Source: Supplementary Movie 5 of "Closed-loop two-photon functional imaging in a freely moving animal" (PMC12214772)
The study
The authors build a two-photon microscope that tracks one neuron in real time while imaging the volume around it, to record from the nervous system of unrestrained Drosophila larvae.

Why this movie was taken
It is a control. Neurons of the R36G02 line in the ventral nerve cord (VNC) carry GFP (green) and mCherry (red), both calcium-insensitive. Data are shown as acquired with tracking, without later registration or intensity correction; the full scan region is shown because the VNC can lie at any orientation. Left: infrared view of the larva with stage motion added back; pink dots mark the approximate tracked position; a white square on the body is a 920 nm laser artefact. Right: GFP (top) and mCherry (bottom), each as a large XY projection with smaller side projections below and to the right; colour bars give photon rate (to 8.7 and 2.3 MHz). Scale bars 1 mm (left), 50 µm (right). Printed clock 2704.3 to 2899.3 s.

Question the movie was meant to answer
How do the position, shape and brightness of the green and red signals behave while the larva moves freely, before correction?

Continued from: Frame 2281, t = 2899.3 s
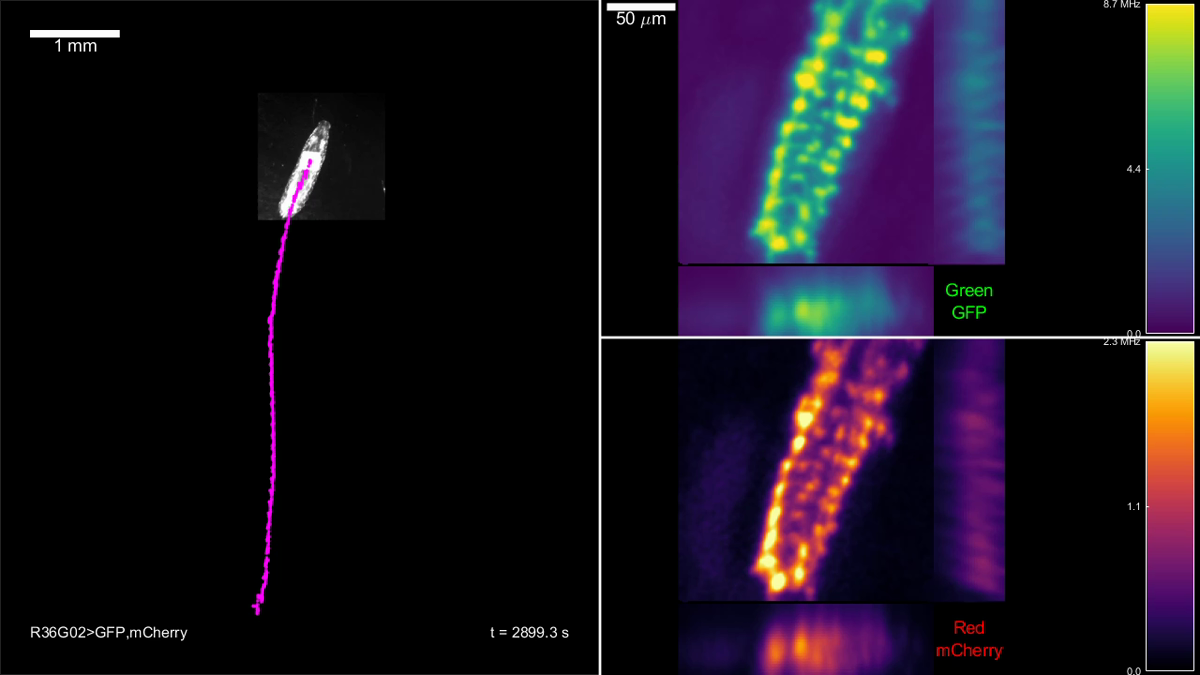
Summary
The larva crawls by segmental muscle contractions that the VNC coordinates (known from other work), and its soft body carries and deforms the cord as it moves. The larva turned first (2704-2707 s), and the cord rolled from two balanced halves into a bright and a dim one. It then crawled forward in about fifty discrete strides. The stride period lengthened from about 2.2 s near 2710 s to 4 s by 2760 s and about 9-12 s at 2831-2858 s, while the advance per stride fell from about 0.13 to 0.05 mm. From about 2871 s strides quickened again, back to about 2.2-2.7 s. The head bent or swept aside near 2784, 2804, 2828, 2861 and 2912 s, and the cord leaned with most of these. The tracked neuron ended about 5 mm from its start by 2899.3 s. Samples continuing to 2917.7 s showed a further 1.2 mm or so, with another turn near 2912-2913 s.

With nearly every stride the cord shifted from a sharp, beaded state to a displaced, streaked one and back. It dimmed up to a second or so before each forward step, was most blurred around the start of the step, and was sharp again about one second later in fast crawling, or two to three seconds later in slow crawling. Body-wall pull and elastic recoil probably drive this cycle, but no muscle or attachment was visible.

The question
The movie answers this clearly in kind, but only partly in amount. The cord stays largely in the scanned volume while the animal travels millimetres, yet tracking one neuron does not hold the rest of the tissue still. The cord rolls (2704.3 to 2706.6 s) and leans (2804.1 s). In each stride its tip swings sideways by about 2-20 µm, and its posterior part shifts by up to about 4 µm in depth, usually more than the anterior part. This agrees with other work, where crawling rotates, moves and deforms the larval brain in three dimensions (PMC10303936). GFP and mCherry fall and recover together, so motion, tilt and depth can mimic rhythmic activity in a single colour. The two do not fall equally, however: in the weaker half mCherry dips by roughly 5-15% per stride and GFP usually by less, so a raw ratio keeps some stride-locked ripple. Bright beads at 2884.0 and 2899.3 s argue against severe bleaching. Colour-scale saturation and projection prevent exact values.

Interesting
1. The cord rocks once with nearly every stride, over a roughly fivefold range of stride period. Its tip swings as far in slow strides (13-16 µm at 2810-2826 s) as in fast ones, and by only 2-5 µm in the regular late crawl (2898-2908 s). The displacement thus follows the contraction cycle and posture rather than speed, and could load the nerve roots rhythmically. I am confident of the stride coupling, less so of the mechanism. Tracking body-wall segments together with the cord would test it; cutting selected nerves would test the pull.

2. The cord's left-right imbalance appeared with the first turn and eased during the late crawl (2900-2917 s). Its roll may depend on posture or on loose suspension in the body. Confidence is moderate, because depth and overlap also alter brightness. Fitting each volume in three dimensions and comparing roll with body curvature would test this.

3. The weaker row looks relatively stronger in GFP than in mCherry, and this difference changes with the stride and as the roll eases. A fixed difference in expression cannot produce that change, so the two channels probably lose signal differently with depth, tilt or blur. Confidence is low to moderate because the scales differ and saturate. Per-cell photon counts at several imposed rolls would help: a ratio that stays with the cell favours expression, and one that follows depth favours optics.

